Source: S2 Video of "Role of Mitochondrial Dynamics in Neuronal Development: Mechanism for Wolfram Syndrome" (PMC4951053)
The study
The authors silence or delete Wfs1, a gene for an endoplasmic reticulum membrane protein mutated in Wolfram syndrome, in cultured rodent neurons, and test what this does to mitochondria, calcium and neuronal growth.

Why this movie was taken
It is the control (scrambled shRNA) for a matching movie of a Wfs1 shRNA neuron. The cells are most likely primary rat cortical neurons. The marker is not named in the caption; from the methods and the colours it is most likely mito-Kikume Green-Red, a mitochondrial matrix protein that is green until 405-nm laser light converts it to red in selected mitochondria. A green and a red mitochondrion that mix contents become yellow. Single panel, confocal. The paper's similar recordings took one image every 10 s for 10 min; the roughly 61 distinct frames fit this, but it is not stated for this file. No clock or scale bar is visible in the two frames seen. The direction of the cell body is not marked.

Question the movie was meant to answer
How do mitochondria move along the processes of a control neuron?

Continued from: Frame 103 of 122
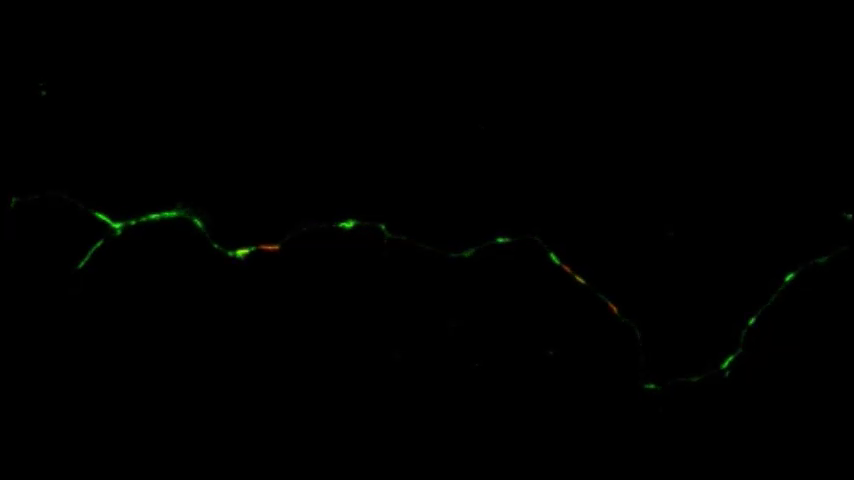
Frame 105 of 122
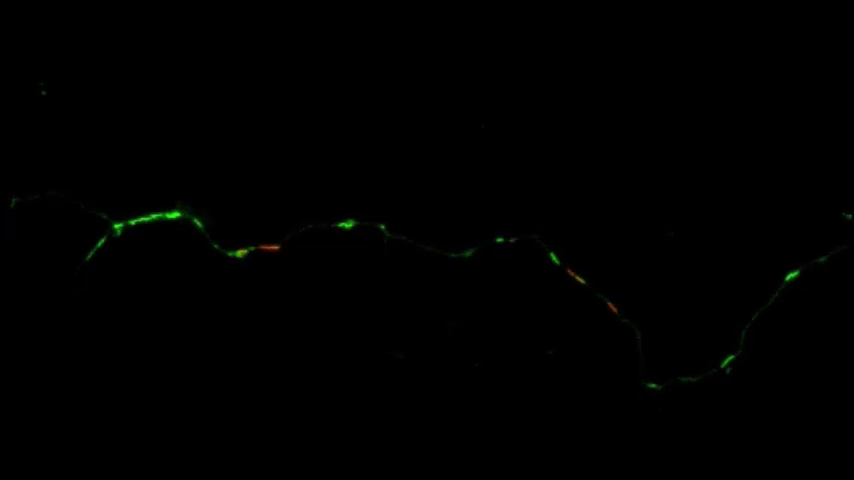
The neuron draws the long incoming mitochondrion through the fork and into the dense chain, so the contact at the fork did not stop it. The upper branch is left almost empty, and the chain becomes brighter and nearly continuous. The green traveller probably enters the chain from the opposite side: the yellow cluster loses its extra brightness and looks more orange again, while the chain's near end brightens. This again favours overlap over lasting matrix mixing, although the two arrivals cannot be told apart inside the chain.

On the far arm, the climbing organelle leaves its position and the rod above becomes longer and brighter, so they have most likely met; overlap and fusion look alike here.

The red piece lies closer to its yellow neighbour again, consistent with a loosely held organelle shifting back and forth. On the middle rise, a faint body with little green signal now lies beside the small rod; it may be a converted fragment, but its origin is unclear.

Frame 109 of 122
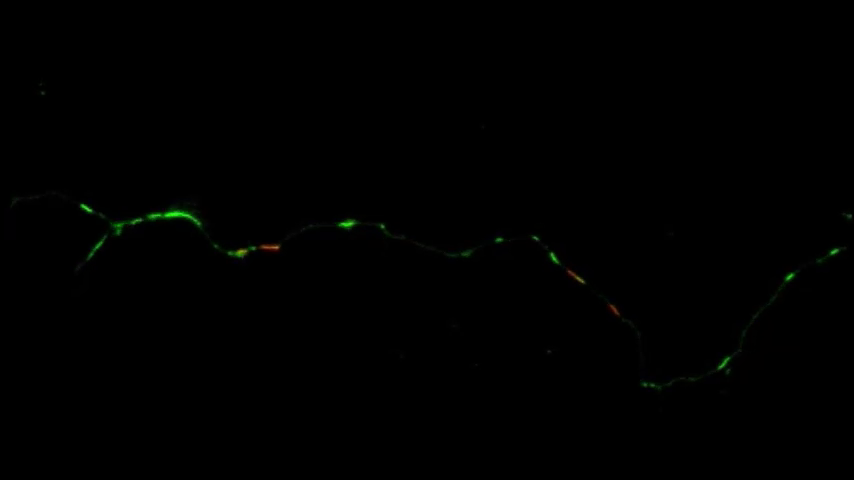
The neuron appears to run two mitochondria past each other inside its densest chain. The brightest stretch shifts from mid-chain toward the end away from the fork, as expected if the long incoming organelle keeps going. Meanwhile the fork brightens briefly, then dims as a green rod emerges on the upper branch. This is probably the green traveller, which would mean it crossed the whole chain without lasting arrest, though release of a resident rod would look the same.

On the far arm, the bright rod becomes shorter again while another appears higher up and then nearly stops. The climber most likely passed over the parked rod, favouring overlap over fusion, although arrival from beyond the view is possible.

The faint body on the middle rise is gone and a small green mitochondrion now rests at the crest just beyond. If they are the same organelle, my suggestion of a converted fragment was probably wrong.

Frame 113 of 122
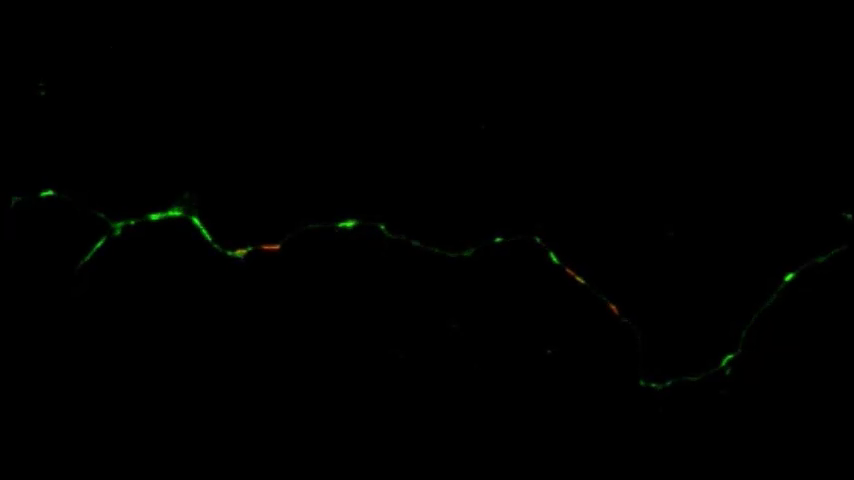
The neuron has carried the long incoming mitochondrion, or most of it, through its densest chain. The chain's bright end reaches the shoulder, then a long rod separates onto the slope toward the yellow cluster, leaving a gap behind. Its similar length suggests that it crossed without lasting fusion to residents, although release of a chain member is still possible. The green rod on the upper branch runs steadily outward, so the two most likely passed inside the chain.

On the far arm, the upper mitochondrion comes back down and is no longer separate, while the parked rod looks brighter, so they have probably met. The upper one carried about the signal of the earlier climber, and it had appeared just as the parked rod lost its extra brightness. It is therefore most likely that same organelle, which passed the parked rod, stalled and reversed, as when opposing motors switch dominance; a new arrival from beyond the view remains possible.

A dim body probably leaves the dip toward the middle cluster. The converted rods stay parked, and the red and yellow pair remains distinct.

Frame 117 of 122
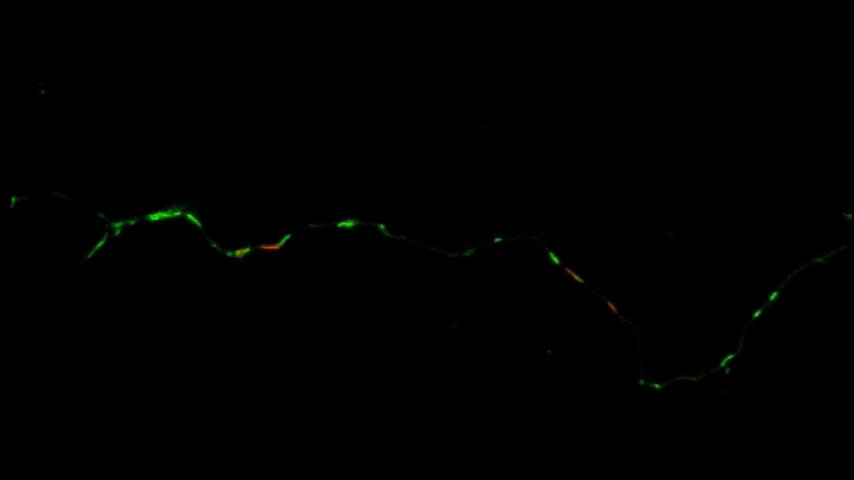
The neuron runs an unconverted mitochondrion past two photoconverted residents in quick succession. The long rod leaves the slope below the shoulder, the yellow cluster turns brighter and greener, then that cluster looks more orange again as a green rod emerges beyond the long red rod. The red rod keeps its colour and place, so this is best read as overlap without detectable matrix mixing. The emerging rod looks shorter than the long incoming one, so part of it may still lie over the red rod, part may have stayed behind, or a different organelle may have been released.

On the far arm, the parked rod's site first gains a separate mitochondrion just below it, then empties, leaving two small rods lower down. The leading one matches the climber in brightness and the trailing one matches the parked rod. The climber has probably passed back over the parked rod and gone on, while the parked rod shifted a short way after it. This supports two organelles that met without lasting fusion, and the parked organelle was also released.

The small mitochondrion from the crest descends to the parked rod on the slope and is no longer separate. On the upper branch, the outward rod has left its position, probably reaching the edge of view.

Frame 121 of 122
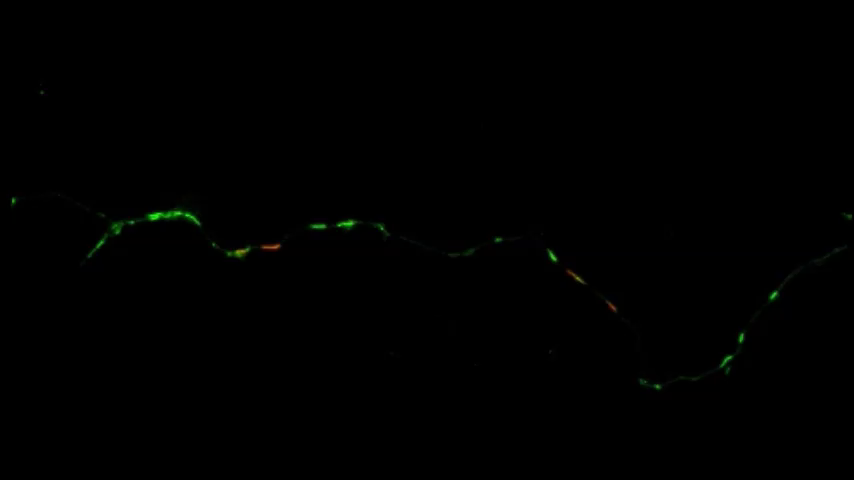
The neuron keeps one unconverted mitochondrion running while holding others in place. The green rod leaves the red rod's end, climbs the slope and comes to lie, still separate, just short of the middle cluster. The red rod keeps its colour, so this passage too left no detectable matrix mixing. Seen whole, the rod is shorter than the long one that came in on the upper branch and carries little more than half its signal, so either part was left behind on the way or this is a different organelle.

On the far arm, the lower of the two small rods runs down to just above the foot group, while the upper one does not move. They are therefore not travelling as a pair; the upper one, probably the formerly parked rod, has settled again after a short shift.

All mitochondria then look fixed between the last two images. Such a simultaneous halt is more likely a repeated image than a real arrest.

Overall, this control neuron moves individual mitochondria both ways in runs and pauses, past mostly parked but releasable residents. Contacts were common and clear fusion was rare: one passing organelle fused briefly with a parked converted rod, divided from it, and carried the mixed matrix away.

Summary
This control neuron distributes mitochondria along one thin process, probably an axon, by keeping most parked while motors carry others past. Times assume 10 s per distinct image, about 5 s per movie frame. At the start, mitochondria form separate rods and a dense chain near the fork. Right after the opening image, four rods or clusters carry converted Kikume, and they mostly stay put. By frame 29 (2.3 min), unconverted mitochondria run in both directions. Through frames 45–55 (3.7–4.5 min), parked organelles are released and travellers pause, then resume. At frames 65–67 (about 5.4 min) an unconverted traveller fuses with the upper converted rod; about half a minute later they separate, and the mixed daughter runs the length of the process by frame 101 (8.3 min). By frame 95 (7.8 min), a red piece has probably split from another converted rod. By frame 113 (9.3 min), a long mitochondrion has probably crossed the dense chain; a shorter rod, perhaps part of it, then passes two converted residents and nears the middle cluster by the last image (about 9.8 min). From other work, kinesin and dynein drive such runs, and syntaphilin can anchor; neither was imaged.

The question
The movie answers this partly. Control mitochondria move singly, in runs broken by pauses, in both directions and past parked neighbours. Frames 17–35 show opposing runs, 45–49 release from parking, 79–95 a pause against a converted rod and then a rapid run, and 71–101 the journey of the mixed daughter, which can be followed by its marker. Reversal is probable in two places: a rod on the upper branch comes in, stops near the fork and turns back (frames 75–95), and a far-arm organelle of steady brightness climbs past a parked rod and returns (frames 101–119). Fast organelles can still exchange identity between images. Outward and inward cannot be assigned without the cell body, and without a scale bar or clock I cannot give absolute speeds. One neurite also cannot establish typical control values, and any effect of WFS1 needs the matching knockdown movie.

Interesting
1. A passing mitochondrion fused with a parked one and left again (frames 65–75). In a single image step the converted rod lost red and gained green while its partner did the reverse; after they parted, both carried nearly the same proportion of the two Kikume forms, and the rod left behind kept it to the end. This is brief fusion and fission, a route by which travellers could renew parked mitochondria, as proposed in models of axonal maintenance [PMC8216566]. My confidence is high for mixing and fair for the exact order within each 10-s step. Faster imaging with Drp1 or mitofusin loss would show what sets the half-minute contact.

2. Most other passages and contacts left no detectable matrix mixing, including more than two minutes alongside the lower converted rod (frames 41–65; see also 29 and 117). In cultured cortical neurons about one contact in 14 is reported to lead to fusion [PMC4798454], which fits the rarity here. I am fairly confident about the lack of lasting mixing, although exchange too small to see is possible. Counting contacts and fusions over many neurites would test whether contact time or motion decides.

3. A parked rod apparently sheds a red piece with close to half of its converted signal as a traveller leaves (frames 87–95), and the piece then stays beside its neighbour without mixing. Passing organelles might pull on residents, division may simply have coincided, or two packed organelles may have come apart. My confidence is moderate for shedding and low for pulling. Imaging Drp1, ER and microtubules together, and counting divisions with and without passages, would separate these.

